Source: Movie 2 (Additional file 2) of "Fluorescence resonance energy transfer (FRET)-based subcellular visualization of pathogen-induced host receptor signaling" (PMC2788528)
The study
The authors use live microscopy and FRET in cultured human cells to ask where and when the SH2 domain of the kinase Hck associates with CEACAM3, a surface receptor that recognises Opa proteins of Neisseria gonorrhoeae.

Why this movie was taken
It is the companion to a movie with full-length CEACAM3. Here live 293T cells express CEACAM3 ΔCT, which lacks the whole cytoplasmic domain, including the tyrosines that can be phosphorylated, fused to EGFP (green), plus the Hck SH2 domain fused to mKate (red). Gonococci expressing a CEACAM-binding Opa protein, labelled with AlexaFluor647 (shown in cyan), were added. Layout, judged from the colours: top left receptor, top right bacteria, bottom left Hck-SH2, bottom right merge. Confocal, one frame per minute for 2 h (121 frames). The caption gives a 10 µm scale bar; no clock is visible in the frames checked.

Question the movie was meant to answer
In cells with the truncated receptor, how are the receptor, the Hck SH2 domain and the bacteria distributed over time, and does the distribution of any of them change?

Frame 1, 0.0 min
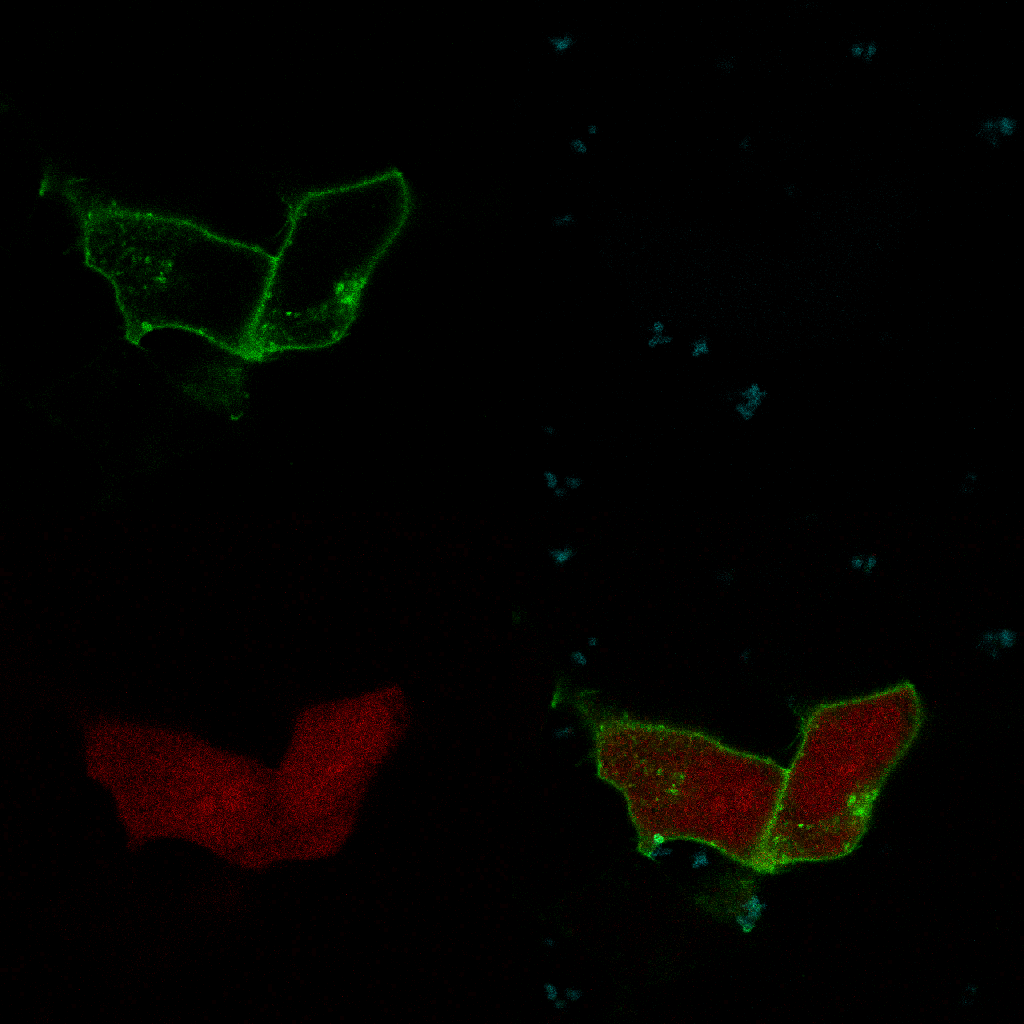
CEACAM3 is a granulocyte receptor whose extracellular domain binds gonococcal Opa proteins. Work on the intact receptor shows that bacterial clustering leads Src-family kinases such as Hck to phosphorylate tyrosines in its cytoplasmic tail; these dock SH2 domains and help drive actin-based engulfment [PMC7026191]. The truncated receptor here keeps the Opa-binding part but lacks the tail, so the experiment asks whether bacteria can still gather receptor and whether Hck-SH2 follows when its docking sites are missing.

Two adjoining 293T cells express both constructs. CEACAM3 ΔCT has reached the plasma membrane, outlining each cell and its thin extensions, and the cell-cell border contains two apposed membranes. Receptor in internal puncta and clusters is probably in secretory or endosomal compartments. Hck-SH2 is diffuse through the cell interior, with no nuclear void, as expected for a fusion small enough to enter the nucleus, and it shows no enrichment at the membrane. A few rounded brighter SH2 spots in the cell interiors have no receptor or bacteria at them and are probably nucleoli.

Gonococci lie mostly in small, scattered groups away from these cells, but a few are already at the lower margin. There, receptor forms a small bright ring at one corner, apparently around a bacterium, and another clump touches a broad, faint receptor haze beneath the shared border, probably a cell extension out of the focal plane. Receptor contact may therefore have begun, without visible SH2 recruitment; one optical plane cannot establish uptake.

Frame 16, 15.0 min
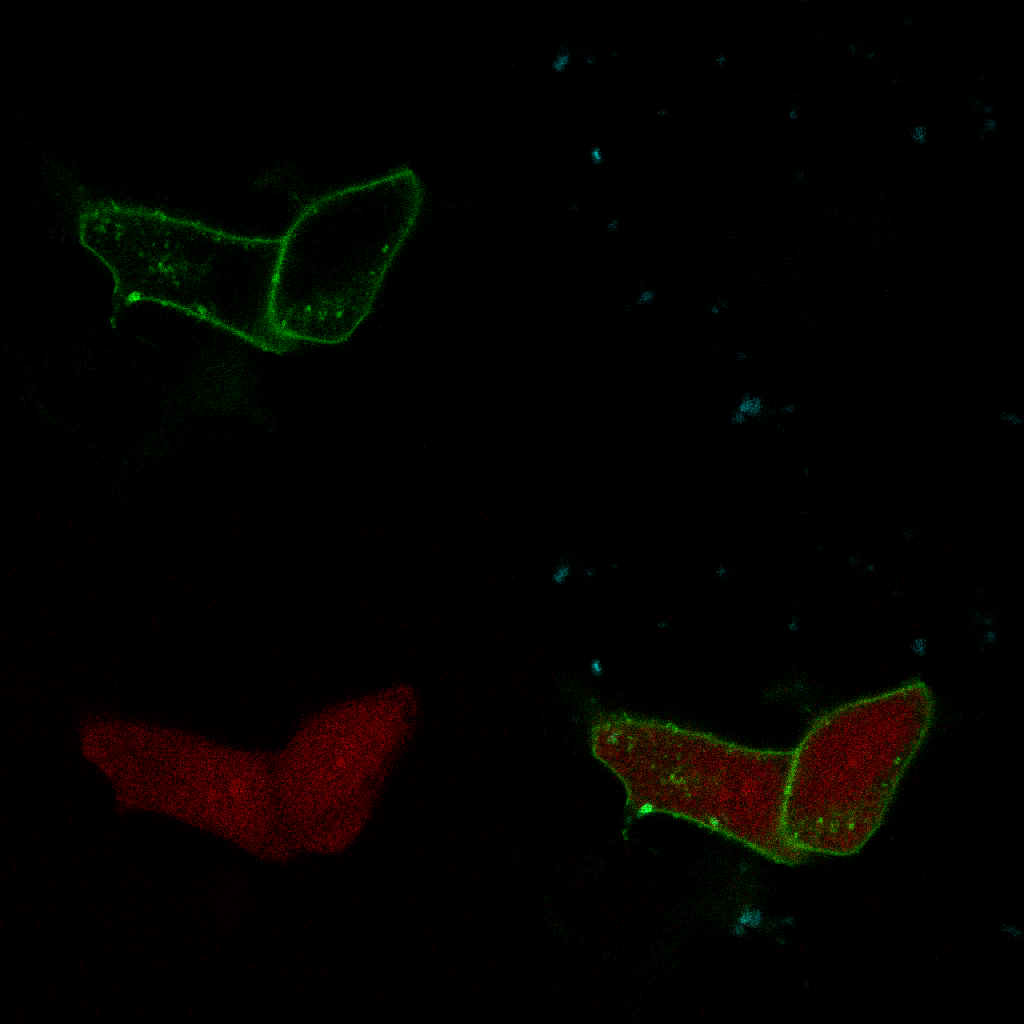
The truncated receptor still gathers where gonococci touch the cell. At the left cell's lower corner, the earlier ring has become a brighter, compact CEACAM3 ΔCT cluster that coincides with bacterial signal. A second cluster has appeared further along the same margin by about 12–15 min, also at bacteria. Multivalent Opa binding probably traps receptors diffusing in the membrane, which needs only the extracellular domain; membrane folding around the bacteria could add to the brightness. From 13 min, a faint bacterial signal with weak receptor also lies just inside the left cell's free end, so a bacterium may be in a fold there or slightly out of the plane.

Hck-SH2 remains diffuse, with no visible enrichment at either cluster, as expected if receptor gathers without phosphotyrosine docking sites. Whether these bacteria are bound or enclosed is unresolved.

The cells also remodel: the right cell rounds, bowing the shared border toward its neighbour, while its large internal receptor cluster gives way to scattered puncta. This could reflect ordinary motility and endosome traffic, or a shift in the optical plane, which may also explain the fading haze below.

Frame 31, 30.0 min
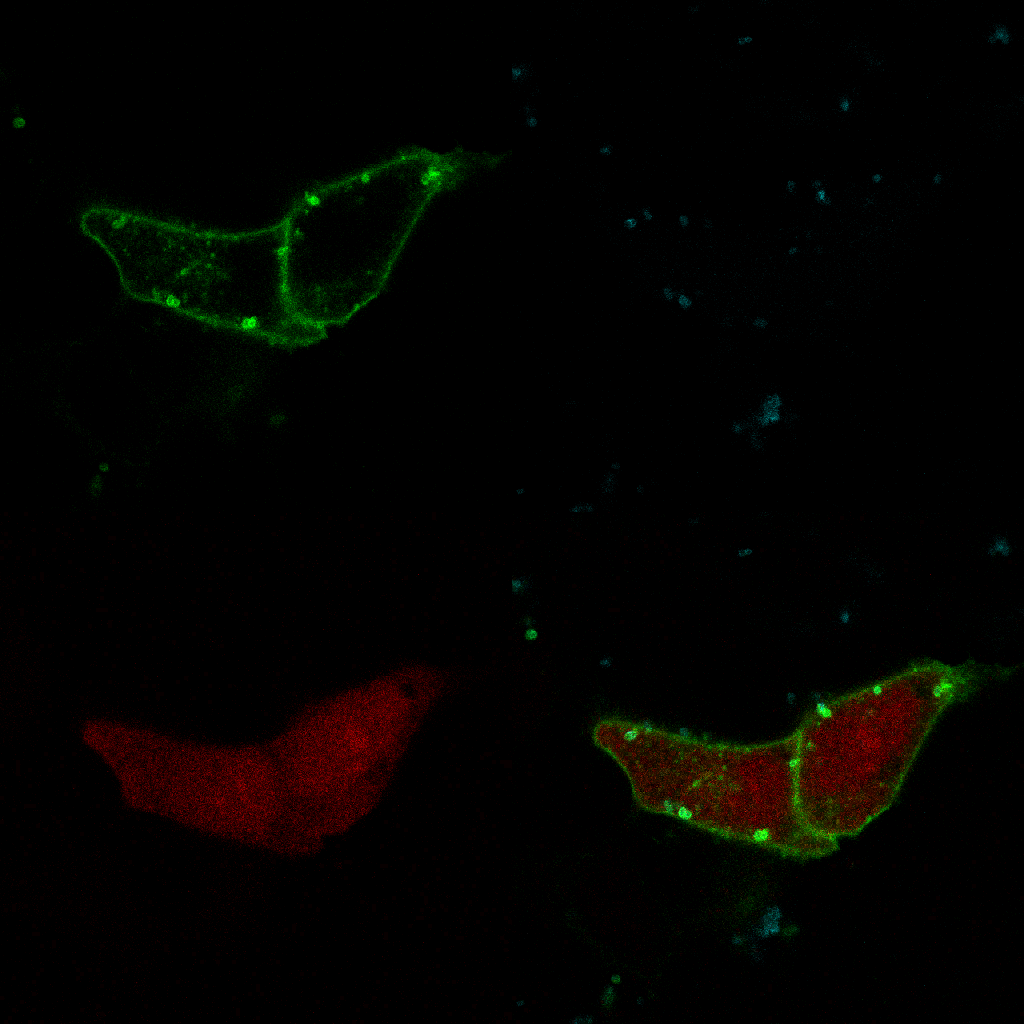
Gonococci now engage the truncated receptor around much of both cells, and CEACAM3 ΔCT gathers at most of these contacts. The bacterium just inside the left cell's free end, faint at first, carries a bright receptor ring from 24 min. New bacteria-associated clusters appear on the left cell's upper margin by 24 min, on the right cell's upper margin beside the shared border by about 27–28 min, and at its tip, the shared border and further along the lower margin by 30 min. Several form rings, consistent with receptor-bearing membrane wrapping bacteria; those inside the outline may be internalized or pressed into an adjacent surface.

Hck-SH2 stays diffuse without matching rings, supporting clustering without SH2 docking. A small SH2-poor spot near the right cell's tip probably marks a vacuole or other excluded compartment.

The original lower cluster slides along the margin toward the shared border while the nearby tail retracts, probably carried by membrane or cortical movement; bacterial motility could contribute. By 28–30 min it has separated into two ringed bodies lying just inside the membrane, which may be the start of entry. The right cell extends a thin protrusion at its tip. Receptor-ringed bacteria also lie away from both cell bodies, perhaps on shed membrane or unseen extensions.

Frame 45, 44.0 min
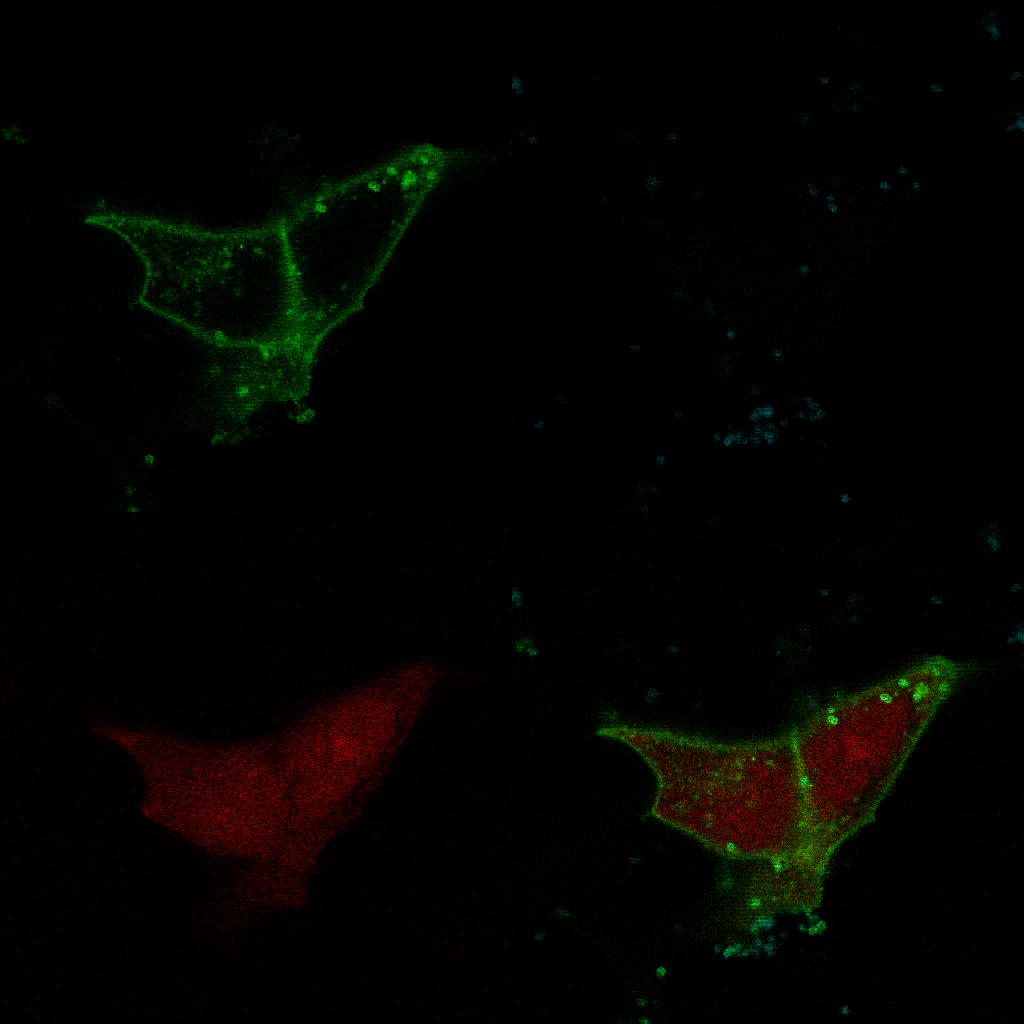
Gonococci held by the truncated receptor move off the membrane and into the left cell. The two ringed bodies from its lower margin go inward together from about 30 min, and by 43–44 min lie roughly two ring widths from the edge, dimmer but still traceable. This fits entry in a vacuole or a deepening pocket; partial loss of focus probably explains the dimming. In other work GPI-anchored CEACAMs and tail-less CEACAM1 support uptake, whereas efficient CEACAM3 phagocytosis needs its tail [PMC3308951], so entry here would be a slower or less specific route and is not proven. The other lower-margin cluster reaches the base of the shared border by 33 min and then leaves the plane. The free-end ring dims, returns, and is gone at 44 min. Several ringed bacteria now lie inside the right cell's outline near its tip and upper margin.

The right cell spreads toward the gonococcal clump beneath the shared border. From about 35 min a broad, thin, receptor-bearing sheet becomes visible below the left cell's intact lower outline, and by 44 min it reaches the bacteria, with CEACAM3 ΔCT ringing several at its edge. Actin-driven protrusion probably extends it, although the earlier haze suggests that part of it already lay out of focus. Meanwhile the left cell's free end sharpens and its side bows inward, as if membrane were under tension between adhesions.

Hck-SH2 fills the sheet diffusely, fainter where the cytoplasm is thin, and still forms no matching rings.

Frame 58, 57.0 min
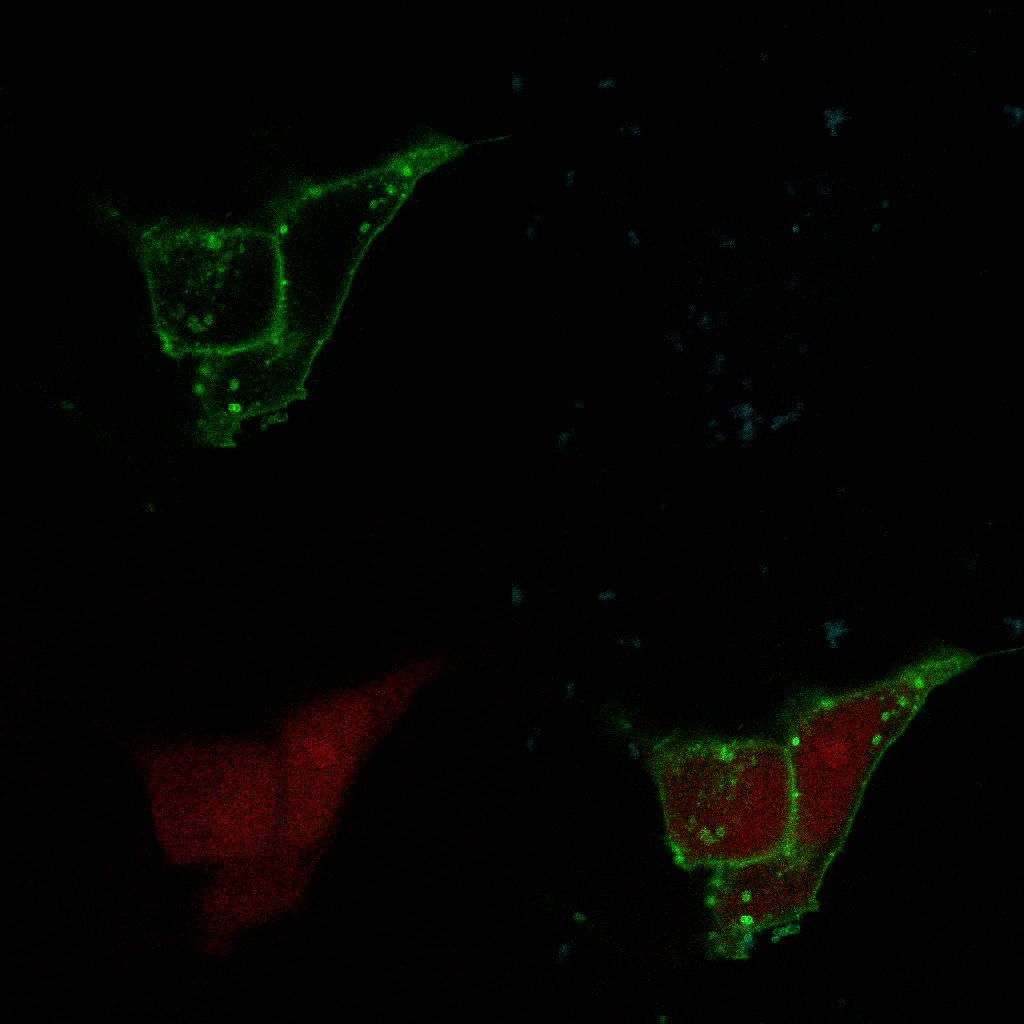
The left cell lets go at its free end and rounds into a compact block: its pointed extension pulls back mostly between 46 and 48 min, leaving only faint receptor traces. Lost adhesion followed by cortical contraction would explain the speed. As the right cell's tip narrows into a thin fibre, its lower lobe thickens and fills with Hck-SH2, and receptor-bearing membrane separates this lobe clearly from the left cell.

Tail-less CEACAM3 continues to envelop gonococci. The ringed group that moved in from the left cell's lower margin sharpens again by 45–48 min, now two to three ring widths inside, as a short row of rings with bacterial signal that persists to 57 min. Such inward travel favours vacuoles, although a deep pocket remains possible. Others lie in the right cell's lobe, including a bright paired ring fitting a diplococcus. The right cell's ringed bacteria spread from the tip along its outer side, and another ring slides along the upper margin into the corner of the shared border. Hck-SH2 stays diffuse and ring-free, so close membrane wrapping proceeds without detectable SH2 recruitment.

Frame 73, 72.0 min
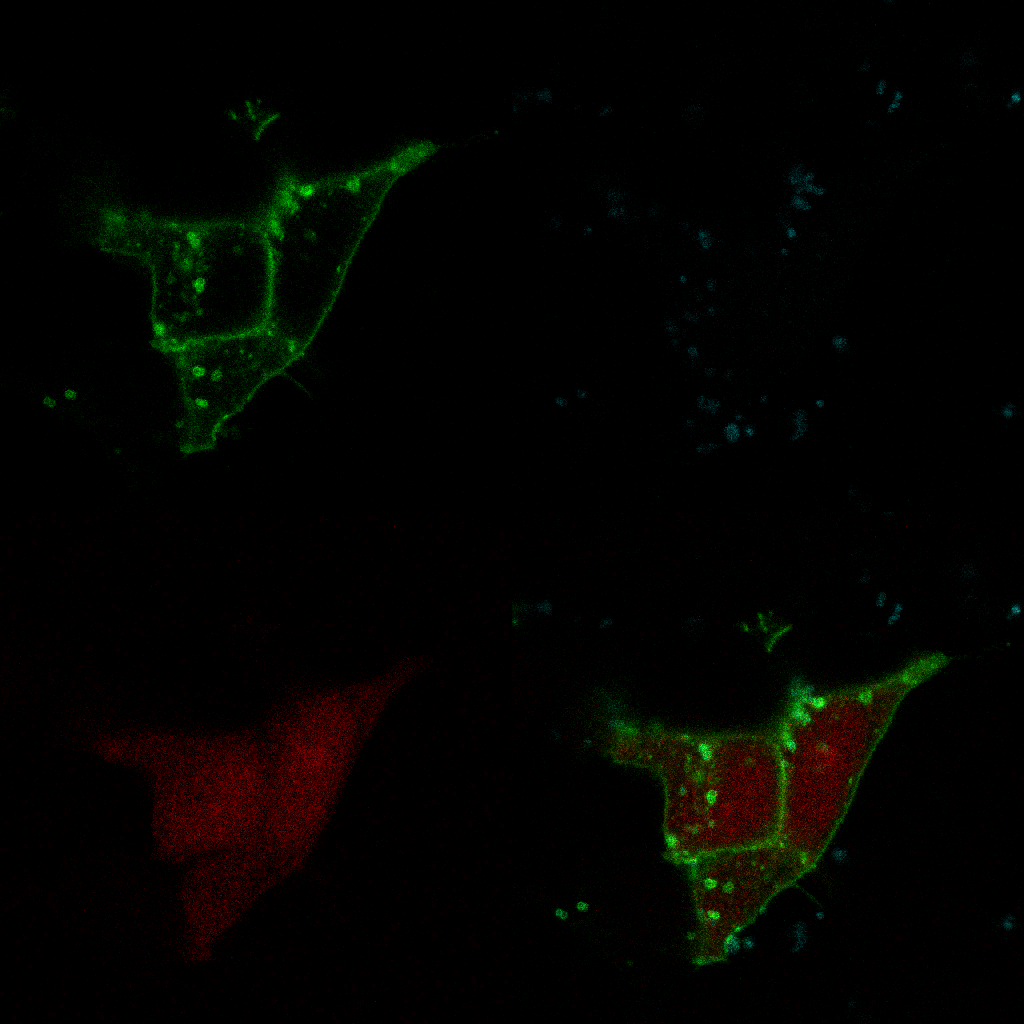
Gonococci build up a new contact site where the shared border meets the upper margin. Bacterial signal already sits just outside this notch with little receptor; CEACAM3 ΔCT swells into a bright spot there at about 59–61 min, and as more bacteria arrive by 64 min it grows into a row of bright clusters and paired rings, mostly on the right cell's side. Truncated receptor therefore remains available for Opa-driven clustering after an hour. Rings also persist in the right cell's lobe and the left cell's interior, where they shift position, as vacuoles might; those near the right cell's tip largely leave the plane or disperse.

Hck-SH2 forms no rings at the new site. A rounded, brighter SH2 spot in the right cell is probably a nucleolus: faint receptor rings with weak bacterial signal appear over this region from about 62 min and then drift off the spot, which stays put. Those bacteria probably lie above, below or in a fold of the nucleus.

By 70–72 min, the left cell re-extends a Hck-SH2-filled protrusion toward bacteria at its free end. Meanwhile the right lobe's outer corner pulls in, leaving what is probably a retraction fibre. Curved receptor-bearing strands beyond the notch change shape without clear bacterial signal, suggesting membrane ruffles or fragments.

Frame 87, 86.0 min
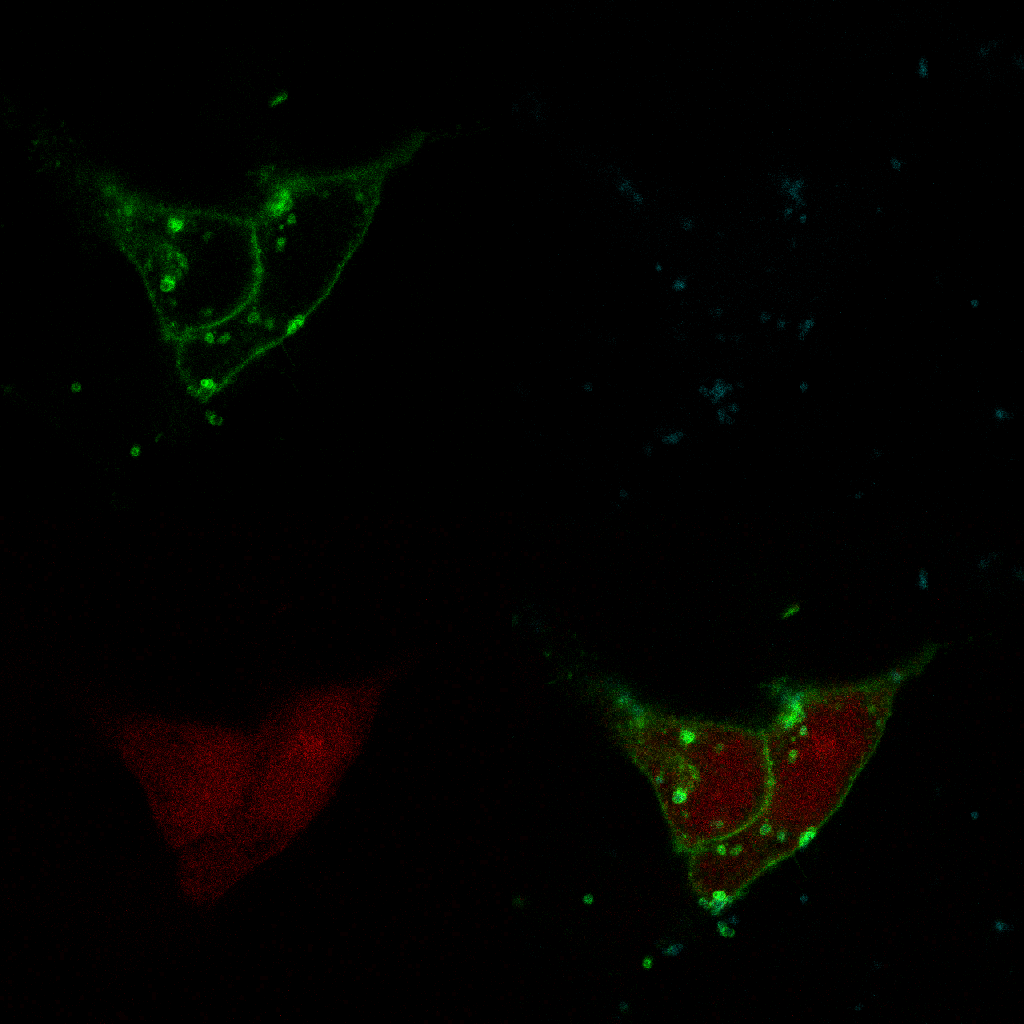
Gonococci keep engaging the truncated receptor at several margins. CEACAM3 ΔCT clusters beside bacteria on the left cell's free end by about 77–79 min and, as bacteria arrive, on the right cell's outer side from 79 min, where the cluster then enlarges. At the upper notch, the row of rings condenses into a compact clump. Deeper in the right cell, the two faint rings over the nuclear region stay together, one brightening at about 78–82 min, and fade by 84 min; by 86 min two brighter rings sit just below the notch.

In the left cell, scattered rings draw together into a chain by 84 min and are partly dispersed again by 86 min. This mobility well inside the outline favours vacuoles over fixed surface pockets, although sealed uptake remains unproven. Even these intimate contacts show no matching Hck-SH2 enrichment.

The cells reshape together. As the left cell's concave side straightens, its angular border with the right cell relaxes into an arc, probably reflecting altered cortical tension. The right cell's lower lobe shortens, mainly after 77 min, with ringed bacteria at its tip and others outside, perhaps on retraction fibres or shed membrane.

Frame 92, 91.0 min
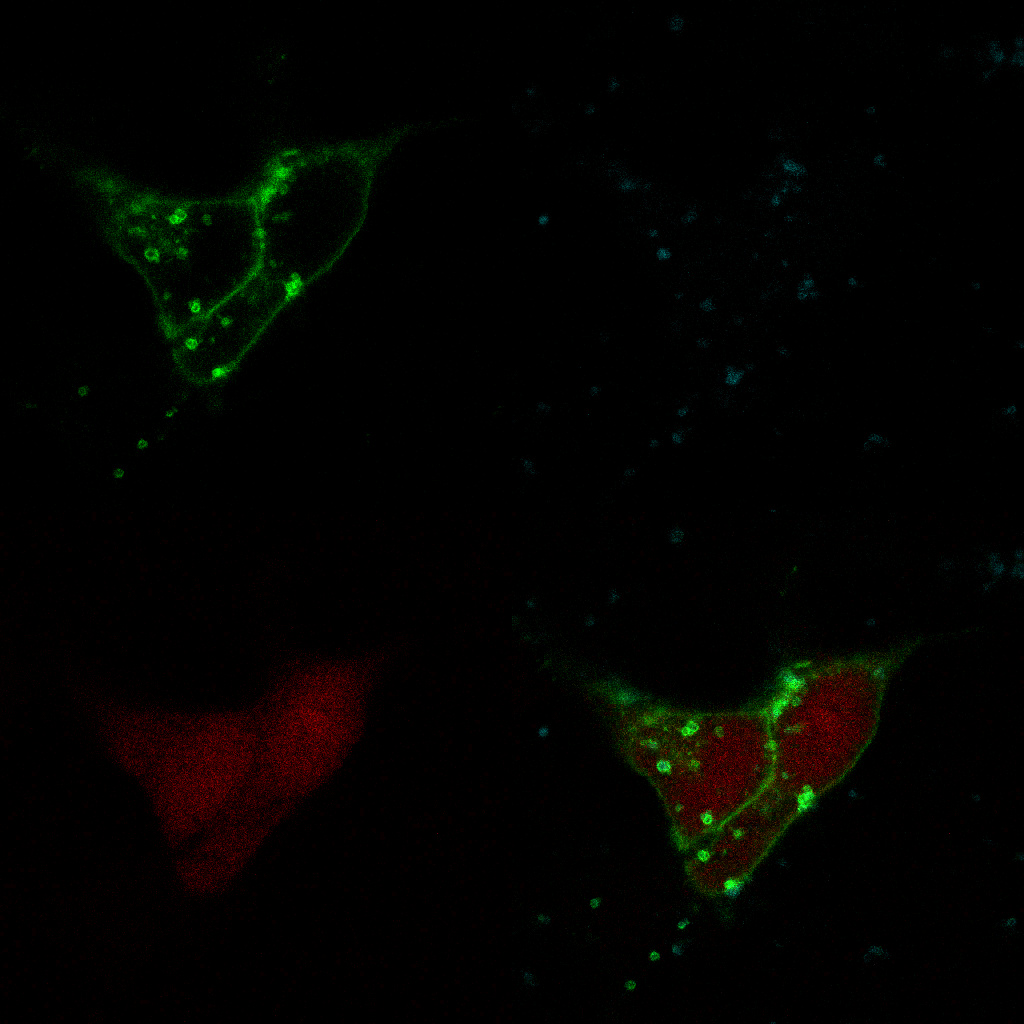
The right cell contracts while both cells keep their gonococcus-associated receptor rings. Its lower lobe blunts from a bacteria-laden point to a rounded end, mostly by 88-89 min, and its opposite tip thins toward a fine fibre. Beyond the lobe, several CEACAM3 ΔCT rings lie roughly in line with the retreating end, which strengthens the idea of bacteria left on retraction fibres or shed membrane. As the lobe draws up, the lower shared border straightens, probably because tension between the cells changes.

The rings inside the left cell separate, and one becomes distinct near the lower border by about 88 min, again fitting mobile vacuoles, though focus may contribute. The outer-side cluster stays bright and moves along with the margin, whereas the notch clump spreads into an elongated row. Brief receptor-bearing strands above it suggest ruffles or moving membrane fragments.

Hck-SH2 remains diffuse and unenriched at rings; an SH2-poor slit follows the lower border, probably an intercellular cleft or thin cytoplasm.

